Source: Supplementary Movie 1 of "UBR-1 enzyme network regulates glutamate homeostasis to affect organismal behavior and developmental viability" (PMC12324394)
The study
The authors use mutants, tagged proteins, proteomics and behavioural assays to ask what UBR-1 does in the worm's movement and development. Human UBR1 variants are associated with Johanson-Blizzard Syndrome.

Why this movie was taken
It is part of the first look at swimming in liquid, which the authors treat as more vigorous than crawling on plates. Two adjacent wells are filmed together through a stereoscope with a colour camera: wild type (wt) on the left, ubr-1(tm5996) on the right. The allele is an out-of-frame deletion, likely a molecular null. Each well holds 4 adult worms in 20 µl of buffer (M9 + 0.01% Tween-20). There is no drug and no fluorescent marker. The clip lasts 20 s; the printed clock reads hours:minutes:seconds:frames. The scale bar is labelled 200 pixels. In Movie 1 a black box marks one animal used for still frames at about 4-5 s.

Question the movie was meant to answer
How do worms of the two genotypes swim, in speed, body posture and tail movement, and do they differ?

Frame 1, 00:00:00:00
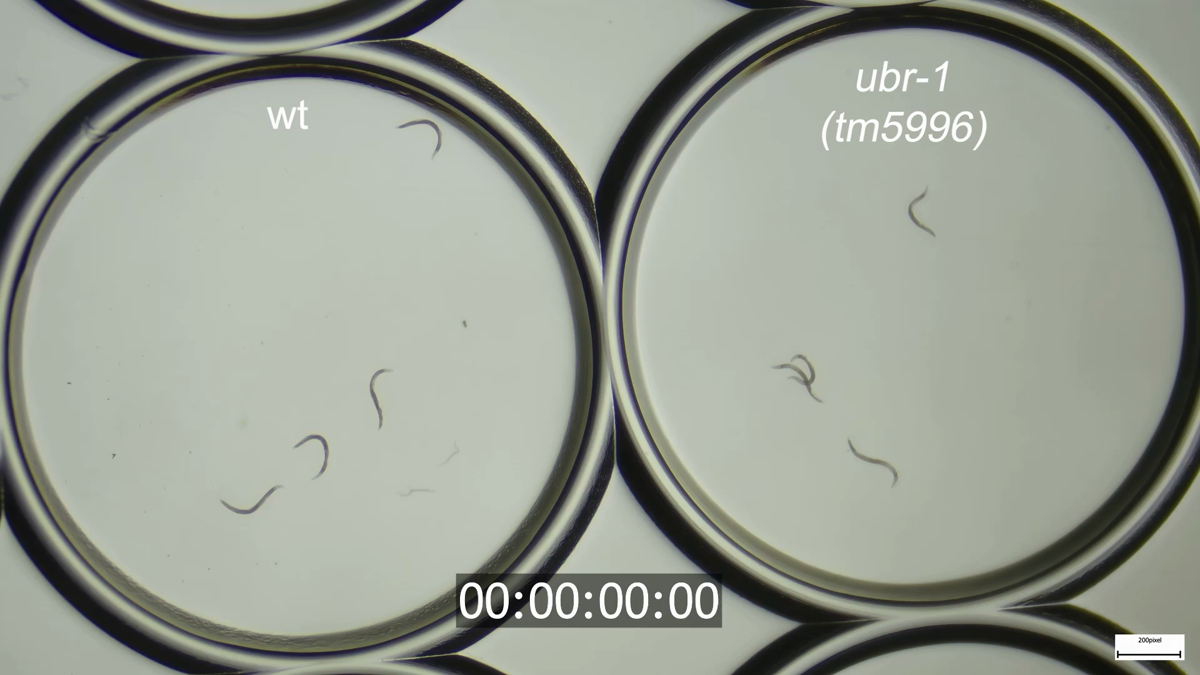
Each adult worm swims by bending its body from one side to the other. Dorsal and ventral body-wall muscles work against an elastic cuticle and a pressurised body cavity. In C. elegans generally, cholinergic motor neurons contract the muscle on one side while GABAergic neurons relax the opposite side, and stretch feedback helps carry the bend from head to tail. In thin buffer, wild-type adults typically thrash in long C-shaped bends about twice a second, much faster than they undulate when crawling.

UBR-1 is a ubiquitin ligase that marks selected proteins for degradation. Earlier work linked its loss to excess glutamate signalling and stiff, poorly coordinated reversals. The comparison here asks whether its probable absence also changes swimming rate, posture or tail movement.

At clock zero, the four wild-type adults are caught at different phases of bending: two are deeply curved, one is hooked at one end and one is in a shallower curve. The four mutants can also bend: one is a crescent, one is sinuous, and two overlap, so their individual postures are hard to separate. Neither genotype is held rigidly straight, so mutant muscle can evidently generate curvature. A single frame cannot show beat rate, wave direction or tail use, so no difference can be claimed yet.

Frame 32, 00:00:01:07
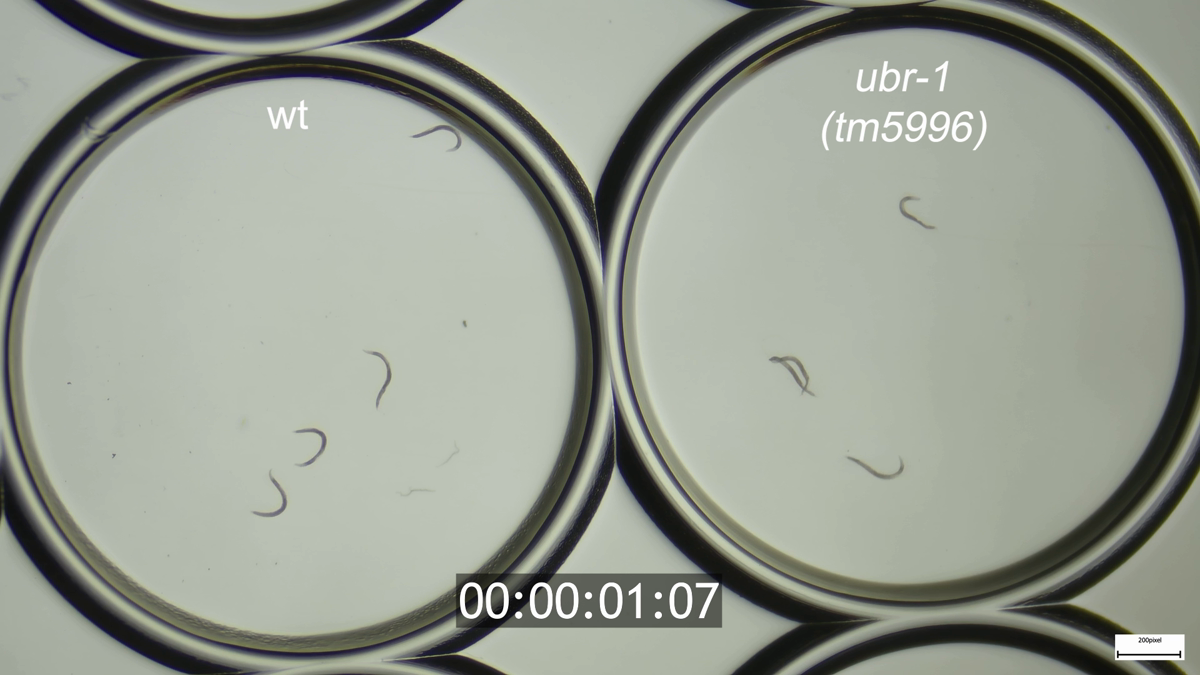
Both genotypes pass bends along the body, so the *ubr-1* motor circuit can still recruit muscle in sequence and switch between sides. The head is the paler end, with a clear tip in front of the darker gut, so wave direction can be read. Most worms that lie free send waves from head to tail, as in forward swimming. The exception is the wild-type worm just above the lowest one: its bends start at the tail and run headward, so it is swimming backward, at roughly 1.4 s per cycle. Forward-swimming wild-type worms take about 0.7 s, the lowest mutant about 0.9 s and the uppermost mutant about 1.1 s, though one or two beats each cannot establish a genotype difference.

The uppermost mutant swings its head and mid-body from side to side while its tail stays almost straight, leaning slightly one way throughout. Weak or badly timed drive to posterior muscles could explain this. The other two mutants keep bending while overlapping, so contact could be hindering them. No worm travels far.

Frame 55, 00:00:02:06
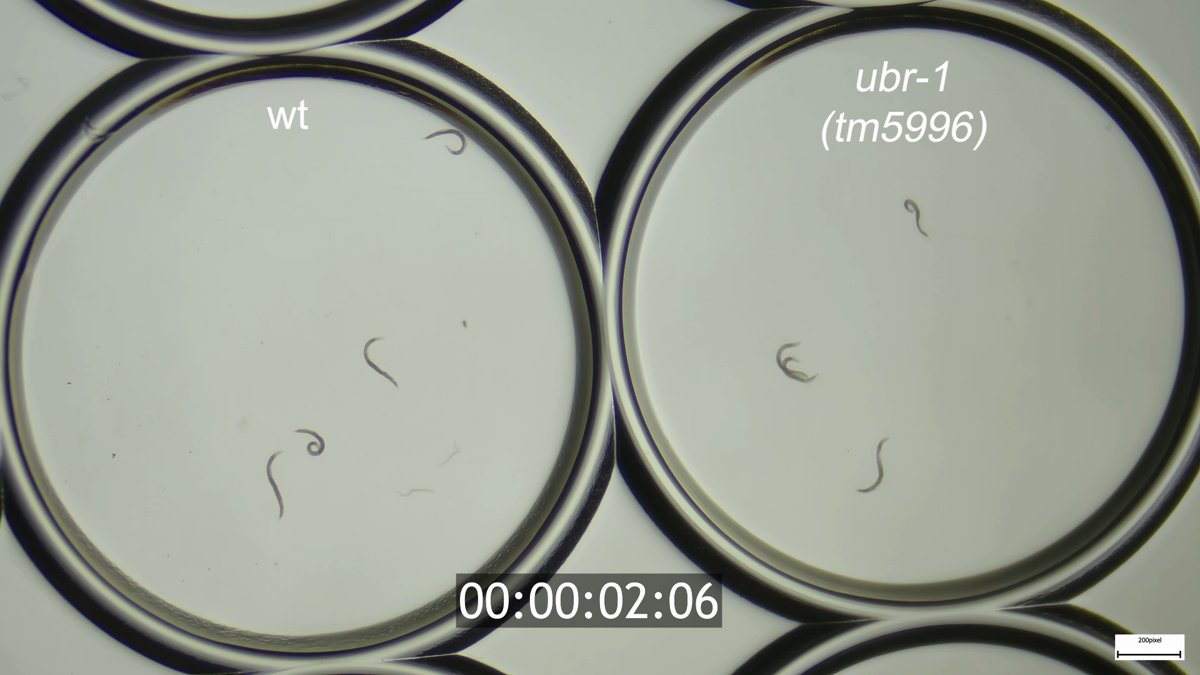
The lowest *ubr-1* worm keeps contracting on one side and is slow to let the other side take over. Its head end tightens from a U into a ring, stays closed for about 0.3 s, then opens into an S, so this bend lasts about 1 s. The uppermost mutant uncurls, passes through a nearly straight posture and folds its head to the other side, again with little movement of the tail. The boxed-to-be wild-type worm cycles in about 0.65 s and the lowest wild type in about 0.75 s.

The backward-swimming wild type ends its reversal by winding its head into a tight spiral. In other work, reversals are often followed by a sharp omega turn (PMC6062986), so this coil is probably a turn, and coiling alone does not define the mutant. Delayed switching between opposing muscles could explain the mutant's longer bend, but a turn could too. The overlapping mutants go from crossed to nested curves, consistent with mechanical coupling.

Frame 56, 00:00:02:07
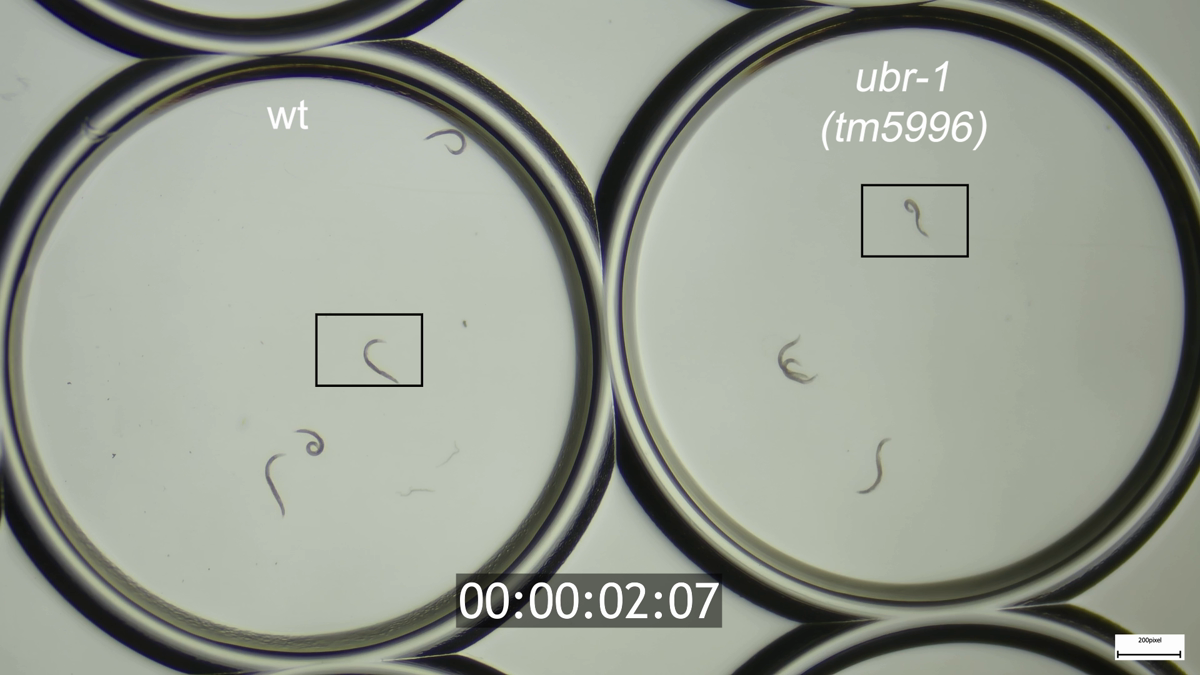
In about 0.04 s, roughly one-fifteenth of a wild-type beat, two wild-type worms visibly advance their bends. The boxed wild type deepens the bend at its head end while the rest of its body straightens, changing from a shallow S to a J. The lowest wild type, also head-up, does much the same. Probably the muscles on the inside of the new head bend are shortening while the opposite bend runs out through the tail, as expected in a forward swimmer.

The boxed *ubr-1* worm holds its head-end hook and the lowest mutant its S almost unchanged. That fits slower alternation but does not prove it, since the coiled wild type and the one by the wall also barely move; any swimmer slows as a bend reverses. The boxes single out one animal per genotype, chosen by the authors, so they are not a random sample.

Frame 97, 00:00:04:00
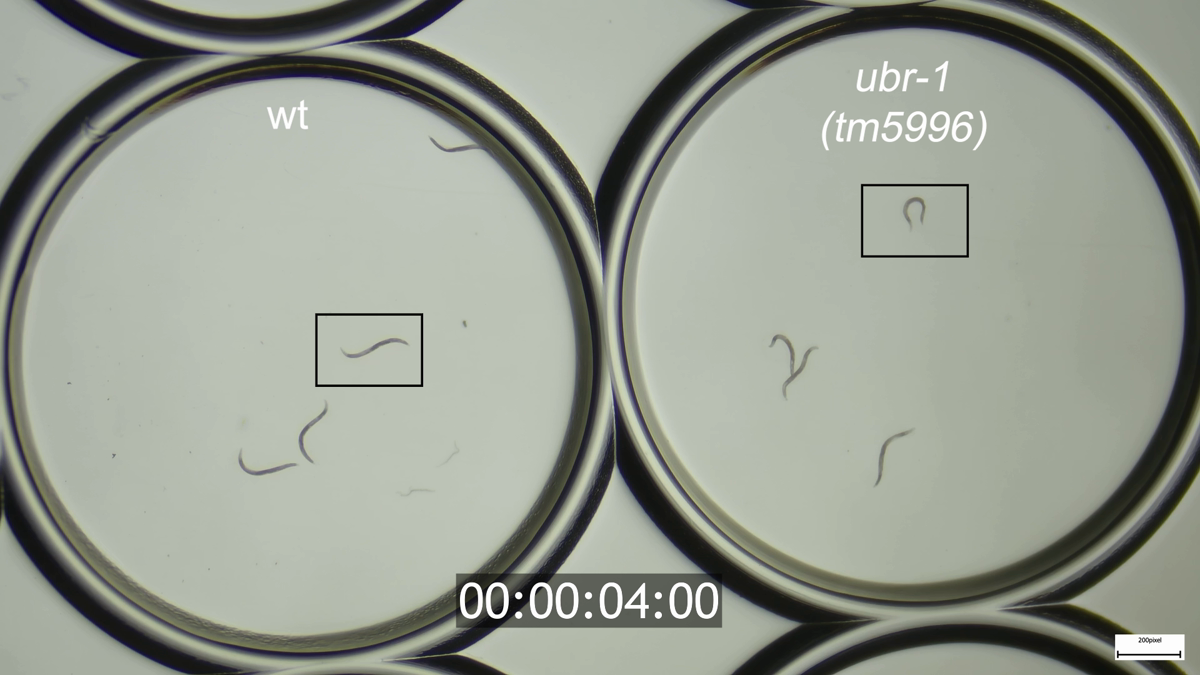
The *ubr-1* motor circuit still produces alternating bends, but the boxed mutant again lets one side dominate. Its head end stays folded into a tight hook or loop for about 0.6 s, then unrolls within 0.3 s and bends over into a deepening arch. Its tail does not follow: it stays bent the same way while the head unrolls and crosses to the other side. Late inhibition of the contracted side could explain the hold, though a deliberate turn is also possible, and the fixed tail points to poor spread of the rhythm into posterior muscle. The boxed wild type also curls its head into a coil, then opens facing a new way, probably a turn.

The wild-type worm that had coiled now swims forward at about 0.65 s per cycle, as expected after a reversal and turn. The lowest wild type takes about 0.75–0.9 s and the lowest mutant about 0.7–0.75 s, so individuals overlap in rate and the case for slower mutants needs tempering. The paired mutants stay crossed, and contact still confounds them.

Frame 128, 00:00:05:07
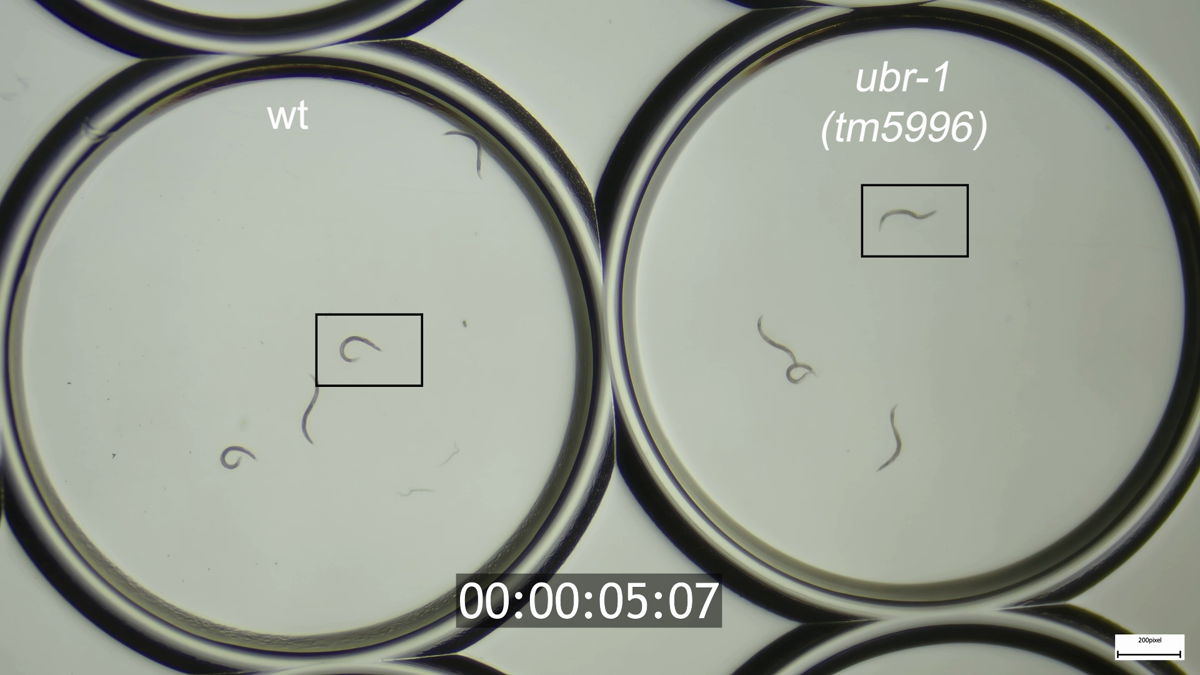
The boxed *ubr-1* worm beats its head at a near-normal pace, about 0.7 s per cycle, but the wave fades before it reaches the tail. Head and mid-body bend almost as deeply as in the boxed wild type, while the tail makes only small bends that do not follow the beat. Its earlier long hooks therefore look episodic, whereas weak posterior movement continues. In the lower paired mutant, the tail curls to one side through most of the interval while the head swings freely, until the head bends round to the tail and closes a ring. Both cases suggest that posterior muscles are poorly driven or released late.

The lowest mutant passes each bend from head to tail, so sequential recruitment is intact there; its cycles take about 0.7–0.9 s. The three wild-type worms away from the wall take about 0.6–0.8 s. Two of them end with the head curled tightly inward, so deep coiling is not mutant-specific. The paired mutants separate briefly before touching again, so contact cannot explain every posture.

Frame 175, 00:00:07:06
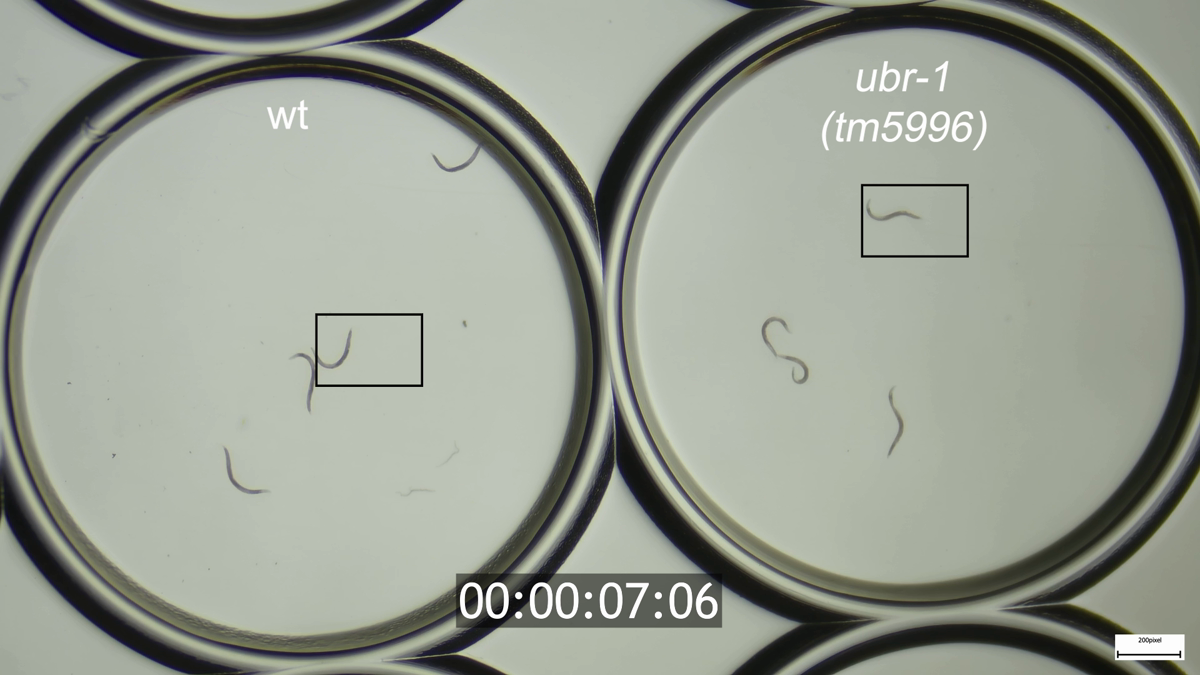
The two paired *ubr-1* worms separate, so contact no longer explains everything they do. The lower one keeps its ring for at least 0.67 s, including after a gap opens, then unrolls into an S. Its tail then hooks to one side and this bend spreads slowly toward the head, the direction of a reversal. Advancing only part-way along the body in about 1 s, it is a very slow one. Earlier work found prolonged, poorly bending reversals in *ubr-1* mutants on plates (PMC5931689); here the bend is deep, so slow handover fits better than stiffness. Its partner swims forward, returning to a C in about 0.8–0.9 s, before the two meet again.

The lowest mutant cycles in about 0.67 s, a wild-type pace, so its rhythm varies. Its bends are shallower than those of the boxed wild type; weaker or shorter muscle activation could explain this. The boxed mutant cycles in about 0.7–0.8 s, still with a weakly moving tail. One wild-type worm also stays coiled for at least 0.33 s, then resumes beating, so coiling does not separate the genotypes.

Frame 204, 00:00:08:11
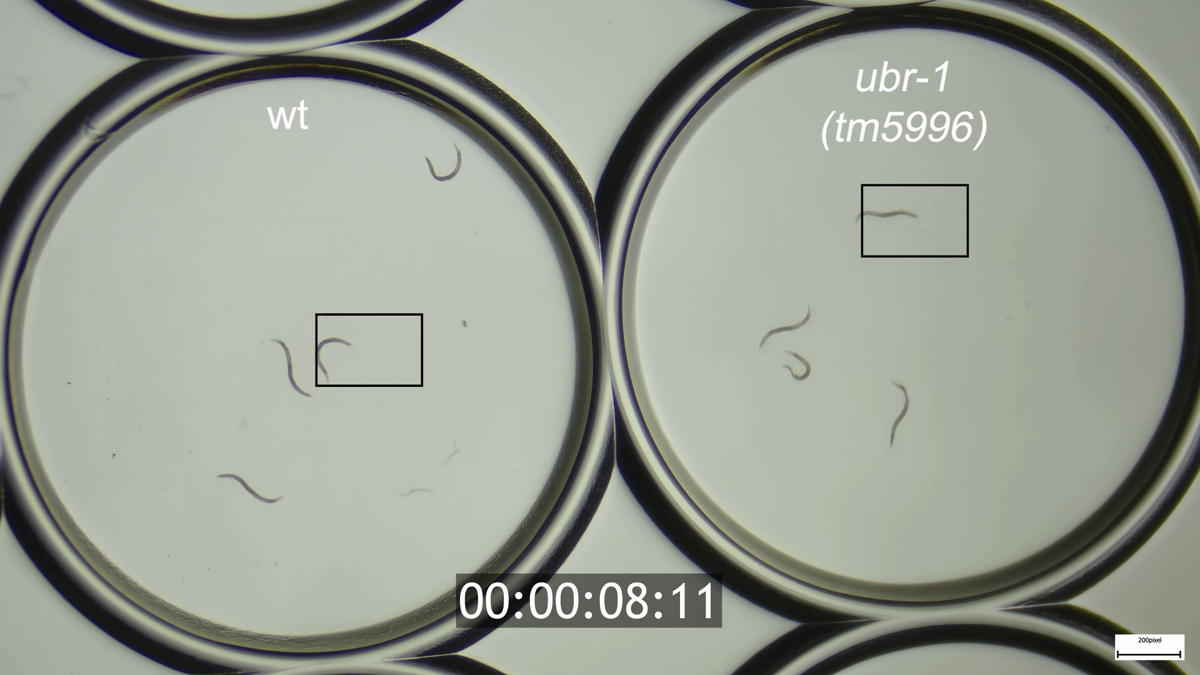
The lower of the paired *ubr-1* worms keeps its posterior half curled toward the same side for the whole 1.2 s, about two wild-type beats. The tail-led bend tightens into a near-ring and creeps headward, and only at the end does the tail tip turn the other way. This is probably a very slow reversal in which the opposite muscles take over late, perhaps from excess excitation or weak inhibition. Contact with its partner may contribute, but the two central wild-type worms also cross and keep beating. The partner meanwhile swims forward at about 0.8–0.9 s per cycle.

The wild-type worm by the wall, head toward the wall, now backs away: its bends start at the tail and run headward at about 1.2–1.4 s per cycle. Its slow beat therefore reflects swimming direction, and it gives a wild-type reversal to compare with, several times faster than the mutant's. Among forward swimmers, the lowest mutant takes about 0.67 s, the lowest wild type about 0.6–0.7 s and the boxed mutant about 0.9 s, so slower alternation shows in some mutants only.

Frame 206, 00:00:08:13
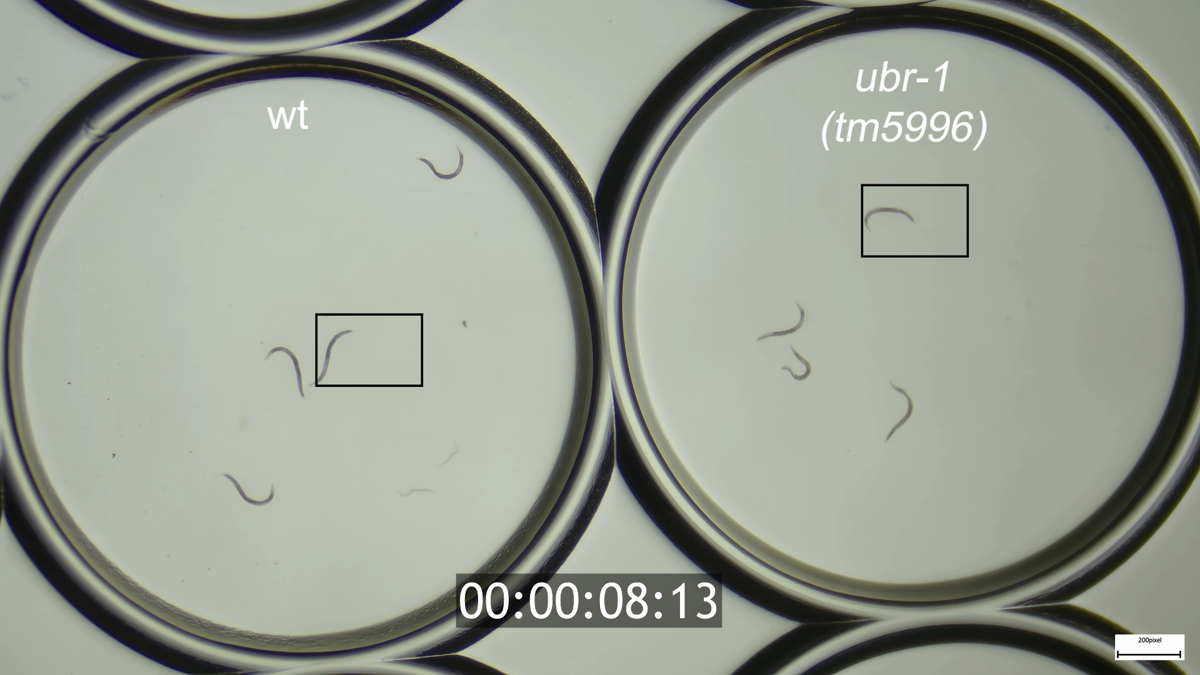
In about 0.1 s, the boxed *ubr-1* worm goes from nearly straight to a distinct arch with its head curling down, about as fast as the wild-type worms change shape. Over the same interval, the lowest wild type deepens a U in its lower half, its upper neighbour hooks over, and the boxed wild type opens from a hook into an S. At least in this mutant, anterior muscle can therefore contract quickly. Its longer cycles more likely come from pauses or late handovers between opposing muscles than from sluggish contraction, though so short a step cannot show how long each phase lasts.

The lowest *ubr-1* worm sharpens its mid-body bend, and the upper of the paired worms moves its bend away from the head. The lower one keeps its main curl to the same side, now at mid-body, while its tail tip is flared outward the other way and its head end straightens. Its prolonged bend is thus not a frozen cramp: it is moving slowly from tail toward head, with the opposite bend starting behind it at the tail.

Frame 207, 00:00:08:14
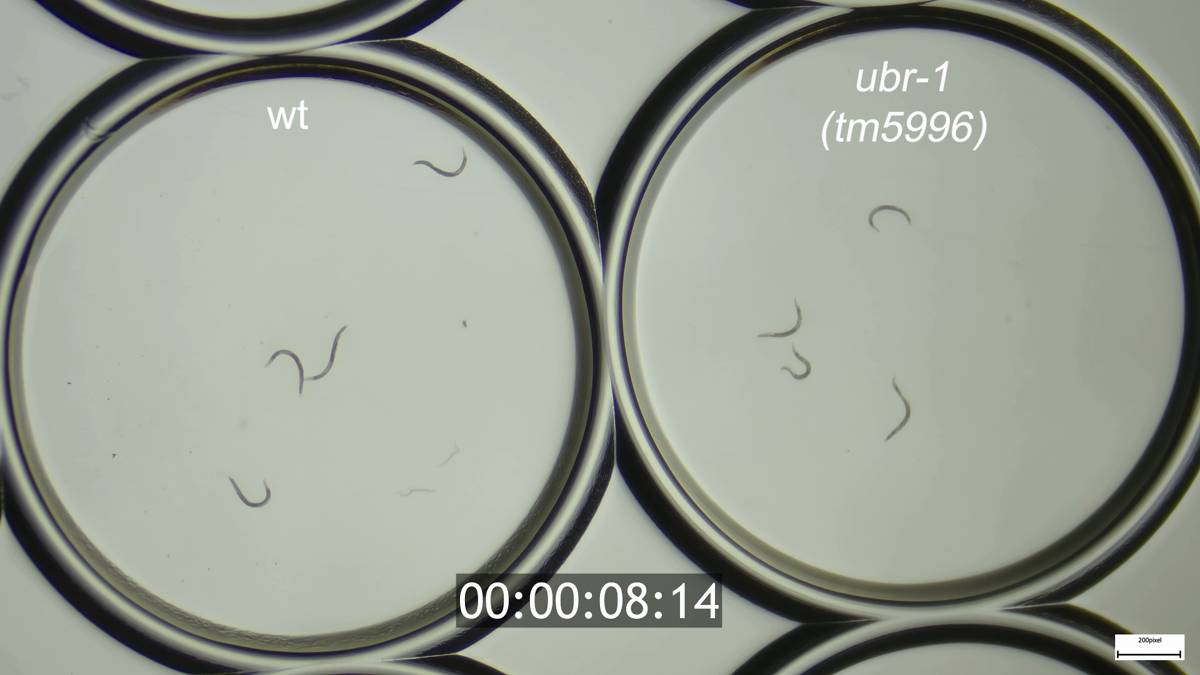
The boxed *ubr-1* worm (its box has now gone) brings more of its body into the same bend. In about 0.04 s its lopsided arch becomes a rounded C with both ends turned down, so contraction on the inner side now probably spans most of its length. This fast change again argues against generally sluggish muscle, at least in this animal.

The wild-type worms advance their bends too. The lowest draws up its hooked end into a fuller U, and its upper neighbour's arch extends into mid-body. The formerly boxed worm straightens its upper bend while the lower one deepens, consistent with contraction shifting to the opposite muscles in different parts of the body. It reaches its neighbour, so contact could affect its next movements.

The other three mutants change less: the lowest shifts its bend slightly downward, and the lower paired worm keeps its curl to the same side. One such step cannot distinguish delayed alternation from a normal slow phase, so the genotype comparison is unchanged.

